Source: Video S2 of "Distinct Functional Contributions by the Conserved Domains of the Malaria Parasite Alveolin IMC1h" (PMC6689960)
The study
The authors work with the rodent malaria parasite Plasmodium berghei. IMC1h is an alveolin, a protein of the membrane skeleton beneath the surface of motile parasite stages. They replace the imc1h gene with GFP-tagged versions lacking one of its two conserved domains and examine ookinetes (the motile stage that crosses the mosquito midgut) and sporozoites.

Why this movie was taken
It shows a representative ookinete of line IMC1hΔ1, whose IMC1h::GFP lacks domain 1, the "alveolin" domain (amino acids 103 to 306). Companion movies show full-length IMC1h/GFP and a line lacking domain 2. Ookinete culture was mixed with an equal volume of Matrigel, a 3D gel, set for 30 min at room temperature and filmed on a Zeiss Axioplan II. Single greyscale transmitted-light panel; no fluorescence is displayed. For ookinete motility the paper states one image every 10 s over 10 min, which fits the 61 frames. No clock or scale bar is visible. Other objects in the field are not identified.

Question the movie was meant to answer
Does this ookinete move in the gel, and if so, how do its position, orientation and path change over time?

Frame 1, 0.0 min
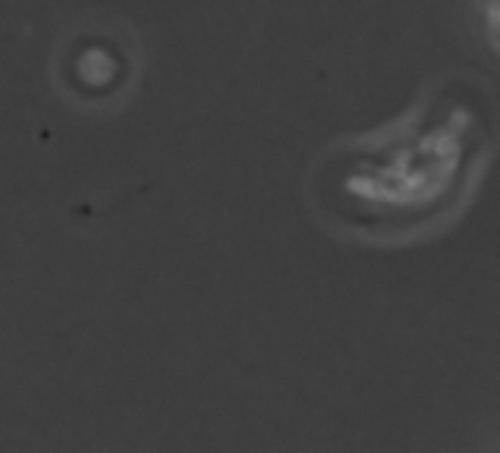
The cell is an ookinete, the motile zygote-derived stage that must leave the blood meal and cross the mosquito midgut wall. From other work, ookinetes glide without cilia or pseudopodia. Adhesins such as CTRP, secreted from apical micronemes, grip the surroundings, and actin-myosin motors anchored to the inner membrane complex pull them rearward, driving the cell forward apical end first. Beneath that complex lies the alveolin network that includes IMC1h, which gives the pellicle its shape and stiffness. In Matrigel, most wild-type ookinetes corkscrew, whereas ookinetes with no IMC1h are wide, lack the banana shape and still glide, but slowly and without a helix (PMC3402405, PMC4286792). Here IMC1h lacks only its alveolin domain, so corkscrewing will be more telling than movement alone.

At the start the ookinete is a strongly curved crescent, so it has elongated and polarised, more like wild type than like the complete knockout. One end is drawn out and narrow, the other blunter, but I cannot tell which is apical. Its mid-body is broad and its concave side uneven, which could be a bulge, but viewing angle or internal granules and vacuoles could also explain it. A single frame cannot show whether it is gliding. The round body some distance away is unidentified, and may serve as a reference for drift.

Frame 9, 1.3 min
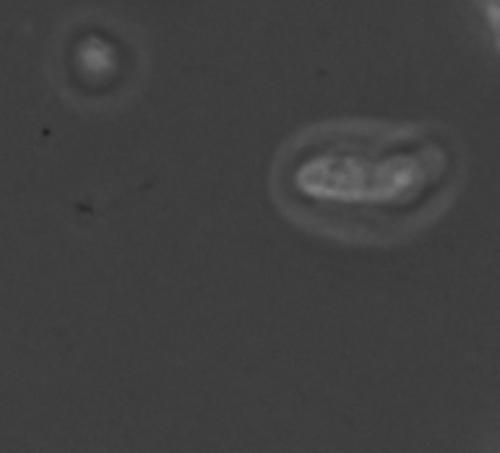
The ookinete is gliding. Its blunter end leads fairly steadily, advancing about a third of the cell's length, while the narrow end follows. Because ookinetes glide apical end first, the leading end is probably apical, which tentatively settles the polarity I left open. The round body shifts only slightly, in a different direction, so shared drift cannot explain this advance. Movement alone says little about the alveolin domain, since even ookinetes with no IMC1h glide; how the cell turns matters more.

As it moves, the crescent appears to flatten, its long axis swings closer to the direction of travel, and the trailing tip becomes paler. I think the curved cell is rolling about its long axis, turning its bend and trailing end out of the focal plane, as expected of corkscrew gliding driven by rearward adhesin transport along a spiral path. Real unbending of a less stiff pellicle is possible too, and a small focus change may contribute, since the round body also looks different. One partial turn cannot establish a helix.

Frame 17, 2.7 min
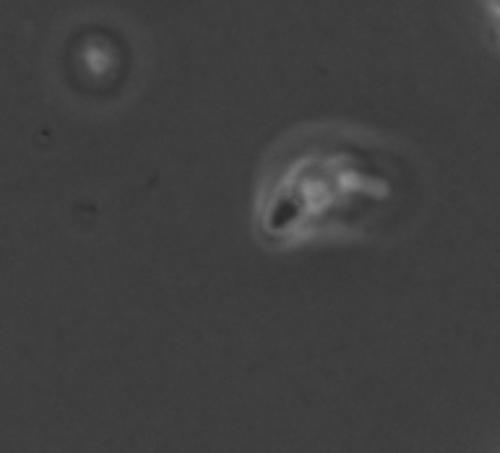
The ookinete keeps gliding, blunter end first, and its bend has switched sides. The trailing end pointed to one side of the body until about 1.5 min, lay nearly straight by 1.8 min, then angled to the other side. Simple unbending would not reverse the curve, so this strengthens the case for a roughly half-turn roll of a fixed crescent, though active bending or tilting remains possible. The front travels a little over a third of the earlier cell length and the rear nearly half, while the round body hardly moves, and the front steers onto a new heading.

From about 1.8 min the leading tip darkens progressively and the cell looks shorter, probably because the tip is tilting through the focal plane rather than because its contents have changed. Turning, rolling and tilting together fit motors driving adhesins rearward along a spiral path. If that reading holds, this cell keeps the rolling that ookinetes with no IMC1h lose (PMC4286792), but one reversal is not yet proof. The handedness cannot be read from this view.

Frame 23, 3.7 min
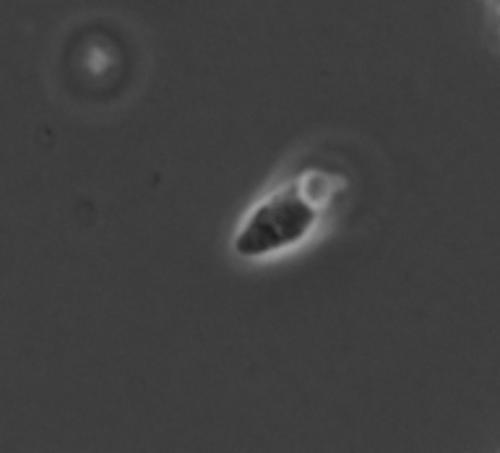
The ookinete keeps gliding and speeds up near the end of this minute. Both its ends advance by roughly a third of the visible cell length, with the largest step after 3.5 min, while the round body stays almost still. The motors are therefore still gaining traction in the gel.

Phase-dense contrast spreads steadily from the leading tip to most of the body, supporting my reading that the cell is tilting through the focal plane. The front arrived first and the body is following it, so the ookinete is probably travelling in depth as well as sideways. The bend largely disappears from this view, consistent with continued rolling, though some real straightening is possible.

Now sharper, the front narrows toward a small, rounded tip, so its earlier blunt look came partly from blur. The ring near the narrow trailing tip could be a vacuole, a pellicle bulge, or the rear curving out of focus; it cannot be assigned to the mutation.

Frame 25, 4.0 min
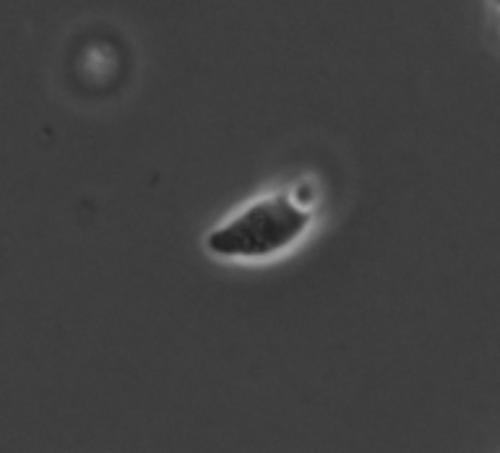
The ookinete keeps up the faster glide that began just before this interval. Its leading tip advances about a fifth of the visible cell length in 20 s, roughly twice its earlier average pace, while the round body barely moves. The ring follows by only about half that distance, so part of the apparent advance may be the cell levelling out or rotating rather than travelling.

The phase-dense part of the body lengthens, and the front curves slightly toward one flank, where the tip also begins to steer. This suggests more of the body is coming into the focal plane and its fixed bend is rolling back into profile, although active bending could look similar.

At the rear, the narrow tip beyond the ring is lost from view by 3.8 min and the ring's centre darkens. The ring is probably the trailing end seen nearly end-on, but an attached vacuole or bulge remains possible, and a slight focus change may contribute.

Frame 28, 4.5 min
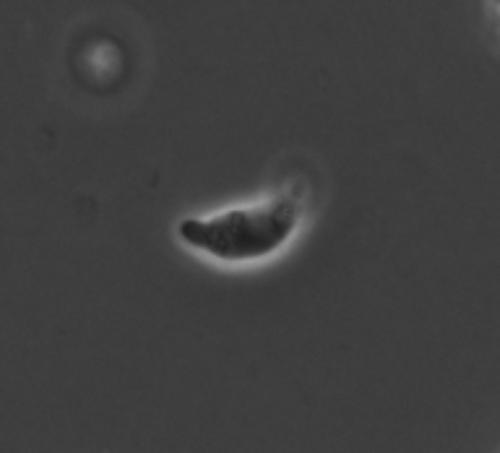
The ookinete keeps gliding at the faster pace, its leading tip advancing about a quarter of the visible cell length in three fairly even steps. The heading turns gradually toward the concave flank, so its path now curves in the direction the body bends. The ring moves far less than the tip, so the visible lengthening again probably reflects levelling or rolling as well as travel.

The crescent is back in profile, and some internal granules seem to shift toward the concave edge, which favours continued rolling of a fixed bend over a simple loss of curvature, although active flexing of the front could contribute. The ring fades into a broad, faint halo, strengthening the idea that the trailing end is curving out of focus, though a bulge could defocus similarly.

Behind the tip, the front narrows into a short neck before the broad mid-body. The cell may be squeezing through gel, or a weakened pellicle may be bulging behind it, but rotation could also expose an existing contour.

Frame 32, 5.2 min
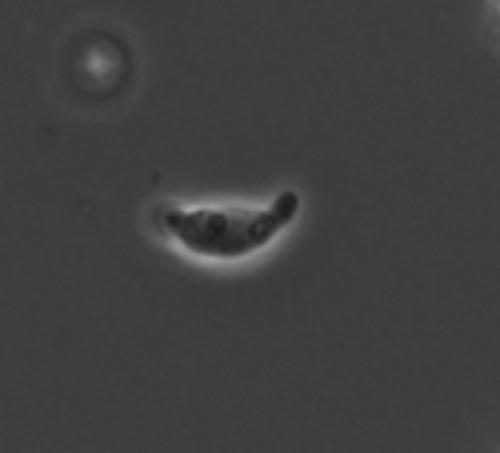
The ookinete keeps gliding while pitching through the gel: its trailing end enters the focal plane from 4.7 min, then its leading tip starts to leave at about 5.0 min. A focus change alone would not easily sharpen one end and blur the other, so tilt or roll of the curved cell is more likely. Its internal granules advance about a sixth of its length, a better gauge of travel than the blurring tip, while a small nearby speck stays put.

The earlier ring now resolves into a solid, finger-like rear, so it was probably the defocused trailing end rather than a vacuole or bulge. A similar faint halo now appears beyond the front.

Two dark clusters with paler centres move forward with the body. They may be crystalloids: P. berghei ookinetes typically carry two, each ringed by vacuoles of haemozoin pigment (PMC3133641). Between them, pale material partly fills the concavity, possibly the nucleus or the bulge expected with defective IMC1h, though rotation could reveal either. The front neck persists as a notch in the concave edge, just ahead of the front cluster, until 5.0 min and shallows by 5.2 min. It could be a fixed contour that is turning away or a passing constriction.

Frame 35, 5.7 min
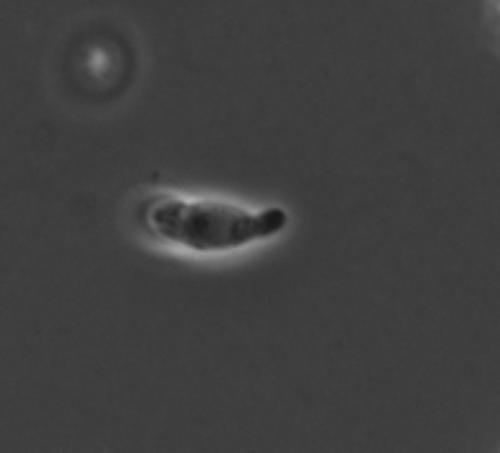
The ookinete keeps gliding while its bend turns out of profile again. Its internal clusters advance about an eighth of the cell's length in 30 s, close to their recent pace, while the nearby speck stays put. The finger-like rear follows and swings steadily into line with the body. The concavity disappears, and that flank becomes slightly convex.

The two clusters shift together, but the rear one loses its clear pale centre, so the cell is probably presenting a different face as it rolls, though real straightening could add to this. The bend also flattened near 1.8 and 3.7 min. Flattening at intervals of about 2 min fits successive half-turns of a corkscrew. If so, the bend should next reappear on the opposite side.

The front is now ringed by a larger bright loop while the rear stays dark and crisp, so the cell probably remains tilted. The pale mid-body still looks swollen, but rotation could explain this as well as a weakened pellicle.

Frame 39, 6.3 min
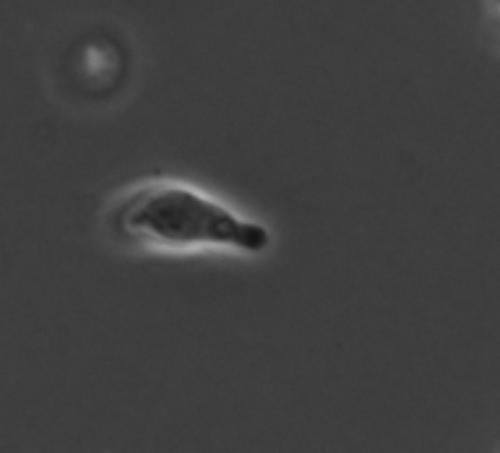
The ookinete's bend has reappeared on the opposite side, as the corkscrew reading predicted. The finger-like rear swings through the body's long axis by about 5.8–6.0 min and then angles the other way, while the formerly concave flank bows outward and the opposite flank becomes slightly concave. Motors are therefore probably still driving adhesins along a spiral path beneath a pellicle that largely keeps its curve, although active bending could contribute.

Internal structures also change face. A pale spot at the front flank appears briefly and is lost by 6.0 min, and the rear cluster regains its pale centre, which favours rolling over pure flexing. The ring advances by about a seventh of the cell's length in 40 s, much the same pace as before, and the swinging rear tip by slightly more, so rolling accompanies real travel.

The front narrows to a point toward the new concave side but stays haloed, so it is probably still out of focus. The broadest region now lies on the convex flank; a weakened pellicle could contribute, but the changing view prevents a firm call.

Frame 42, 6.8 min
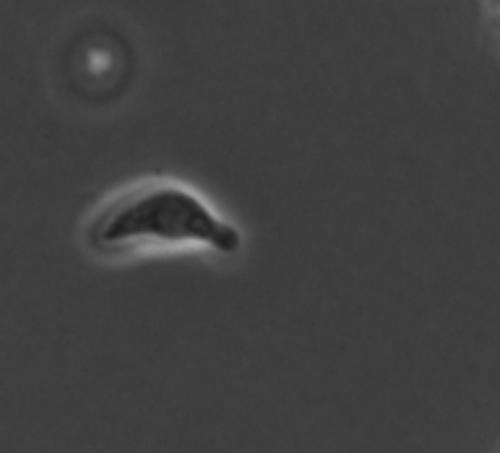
The ookinete continues its roll and is again a clear crescent, now bent the opposite way from 4.5 min. Its bend deepens steadily, with both ends angling toward the new concave flank. The interval between these opposite profiles, a little over 2 min, supports a corkscrew turn of roughly 4–5 min, although active bending could add to the curve.

The cell also speeds up: the ring in the rear cluster advances about a fifth of the cell's length in 30 s, about two-thirds faster than its recent pace, while the nearby speck stays put. The front steers toward the concave side, so the path again curves with the bend.

The leading tip darkens and sharpens as the rear pales slightly by 6.8 min, probably because the cell is pitching back through the focal plane. A pale, rounded area reappears between the clusters, beside a slight swelling of the concave edge. Its return on that inner face suggests a fixed feature, perhaps the nucleus or a mutant bulge.

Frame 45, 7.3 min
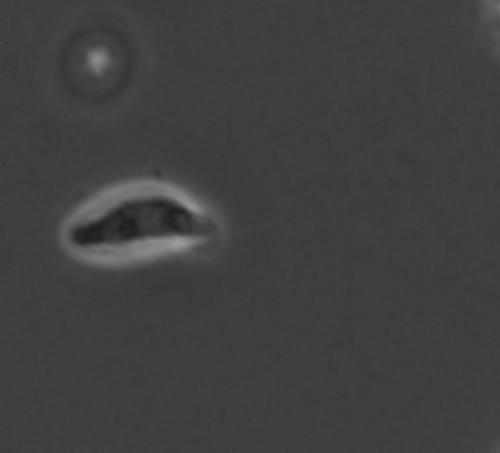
The ookinete keeps gliding and finishes pitching back through the focal plane. The ring in its rear cluster advances about an eighth of the cell's length in 30 s, slower than in the previous interval, while the nearby speck stays put. The tip gains about a quarter in even steps, but part of that is the front coming into focus. The front darkens as the rear fades, the reverse of the tilt at 5.7 min. That reversal, along with the roll, is what a curved cell following a helix should show, although a change in path depth could do the same.

The front cluster lies near the concave edge, as it did at 5.0 min, although that edge is now the opposite flank. Pure side-to-side flexing would have left the cluster on its original flank, so this is good evidence that the whole crescent has rolled by about half a turn.

The bend is flattening again: the concave flank straightens and its slight swelling disappears. This probably begins the next quarter-turn, and the swelling's loss suggests rotation rather than a lasting bulge, though real straightening remains possible. In sharper focus the leading end is a narrow, rounded knob.

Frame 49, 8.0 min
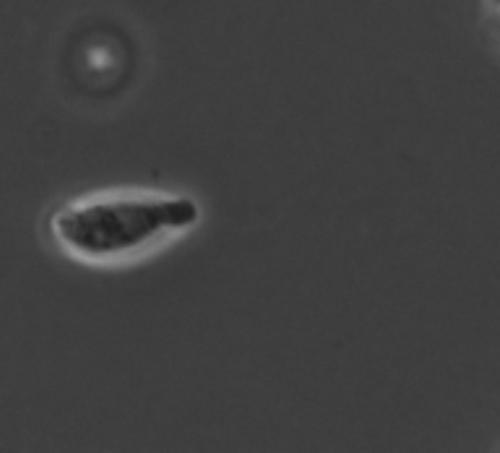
The ookinete keeps gliding while its roll carries the bend through another flattening. The concave flank straightens by about 7.5–7.7 min and is convex by 8.0 min, as the rear swings across the long axis to angle the other way. Flattened views have now recurred at roughly 2 min intervals, which supports repeated half-turns, although active bending could contribute.

The front cluster and rear tip advance about a seventh of the cell's length in 40 s, while the speck barely moves. The leading tip gains less with each step, probably because the front is tilting or turning out of profile rather than because the motors are losing traction.

The rear resolves into a dark finger from 7.7 min and the front tip pales by 8.0 min, undoing the recent pitch. That quick return does not map neatly onto the 4–5 min roll, so changes in path depth probably contribute. The front half now looks broad and swollen; a weakened pellicle could do this, but the newly exposed face could too.

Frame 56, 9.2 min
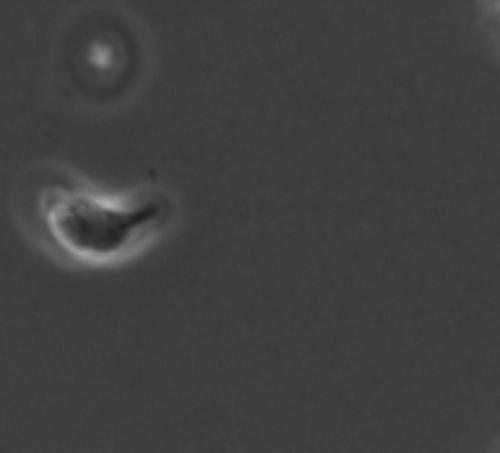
The ookinete's bend has come back into profile, concave on the flank opposite the one at 6.8 min. That flank straightens by about 8.3 min and hollows steadily from 8.7 min as both ends angle toward it. The ringed front cluster again lies beside the concave edge by 8.5 min, having changed flank with the bend, which favours rolling of a fixed crescent. Opposite profiles a little over 2 min apart again fit a 4–5 min corkscrew turn, although active bending could contribute.

Sideways travel slows. The rear tip draws in by about a quarter of the cell's length while the mid-body hardly shifts and the front edge gains little, so the cell looks shorter. The leading end pales into a widening loop and the rear thins under its own halo. I think the front is steering out of the focal plane and much of the shortening is foreshortening, but the motors could also be losing traction; a slight focus drift may add blur.

The mid-body looks broad here mainly because both ends are leaving focus. In the sharp profiles at 4.8–8.0 min the cell was about four to five times as long as wide, so gross swelling is unlikely; a slight bulge remains possible.

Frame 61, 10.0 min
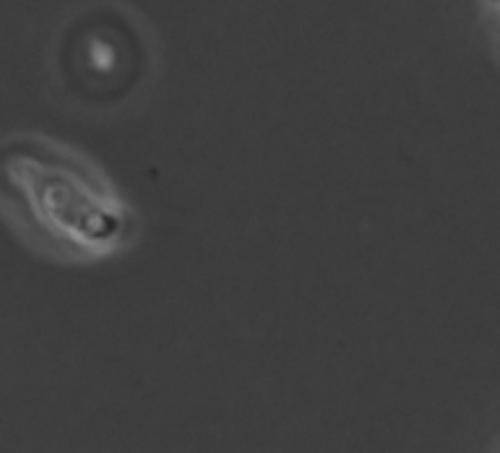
The ookinete is still gliding when the movie ends, so the slower sideways travel at 9.2 min was not a lasting loss of traction. The leading tip and rear each gain more than a quarter of the cell's length in 50 s while the speck stays put. The front again steers toward the concave flank, which then flattens. This fifth flattened view, about 2 min after the last, fits continuing half-turns of a corkscrew, though active straightening could contribute.

The front and mid-body turn pale as the rear finger shortens and disappears, probably because the curved cell is climbing or diving through the gel and pointing its rear along the line of sight. A pale-centred ring emerges at the finger's base while the finger is still visible, where the rear cluster should lie, so it is probably internal, such as a vacuole or crystalloid.

The cell thus keeps a curved body and what looks like helical gliding, which ookinetes with no IMC1h lose (PMC4286792), so the rest of the protein probably still supports the pellicle. Its turns are slow, however: the full-length IMC1h companion repeats its views every 2.1–2.3 min and travels nearly four body lengths in its movie. One cell per line cannot show whether the missing domain causes that difference.

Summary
Ookinetes glide when secreted adhesins grip the surroundings and actin-myosin motors beneath the plasma membrane pull them rearward; this machinery is known from other work and is not visible here. The pellicle supplies a stiff, curved chassis, to which IMC1h normally contributes. Ookinetes with no IMC1h still glide, but they are wide and move without a helix (PMC3402405, PMC4286792). This ookinete carries IMC1h without its alveolin domain. It stayed a slender crescent and glided for all 10 min with the same end leading, probably the apical one.

Its bend flattened or switched sides at about 1.8, 3.7, 5.7–6.0, 7.5–8.0 and 10.0 min, with opposite profiles at 4.5 and 6.8 min. The front cluster stayed on the concave side when that side switched flank (5.0, 7.3, 8.5 min), so the best reading is a fixed bend rolling through a full turn every 4–4.5 min, although active flexing could contribute. Each end also passed in and out of focus, as expected of a cell tilting in three dimensions. Sideways advance quickened near 3.5 and 6.5–6.8 min, slowed by 9.2 min and then resumed, so traction was not lost for good.

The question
Yes, this ookinete moves, and the movie shows that clearly. Between 0.0 and 10.0 min it travels a net distance of about 2.3 of its own lengths (using its length at 7.3 min), while the round body and the speck hardly shift. Its heading weaves from side to side, often toward the concave flank, and its final axis is turned well away from its starting one (compare 0.0, 3.7, 5.7, 7.3 and 10.0 min).

The movie answers the question only partly for the three-dimensional path. A corkscrew is well supported, but its handedness and depth are not resolved. In the companion movies, the full-length IMC1h cell turns about twice as often and covers nearly four lengths, whereas the cell lacking domain 2 is waisted and shows no regular bend reversal that I can see. This ookinete therefore looks intermediate, but one cell per line, without scale bars, cannot show whether its slowness is due to the missing domain.

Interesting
1. The cell advances roughly one body length per inferred turn, close to the full-length companion, although each turn takes about twice as long. This could mean that body curvature or the layout of motors and microtubules fixes the helical pitch, while motor output or grip sets the pace. Confidence is moderate for rolling and low for the ratio. Fast 3D tracking of internal landmarks in many cells of each line would test it.

2. Sideways speed fluctuates, slowing at 9.2 min as the front defocuses and then recovering. Changing path depth could explain this, as could cycles of adhesion and release. Confidence in an adhesive cause is low. 3D speed measurements combined with traction imaging in bead-loaded gel would separate the two.

3. The outline is uneven, with a finger-like rear that narrows behind the rear cluster in several faces (5.2, 6.8, 8.3 min), yet in focus the cell is about four to five times as long as wide, near the wild-type mean of 4.7 and unlike the 2.1 of complete knockouts (PMC4286792). The pellicle may be slightly weak locally without being grossly swollen. The two clusters, which keep their order along the cell (5.2, 7.3 min), may be crystalloids with pigment. Confidence is low to moderate, because defocus alters apparent width. Volume imaging with membrane and crystalloid markers, electron microscopy and osmotic-shock tests against full-length IMC1h would help.

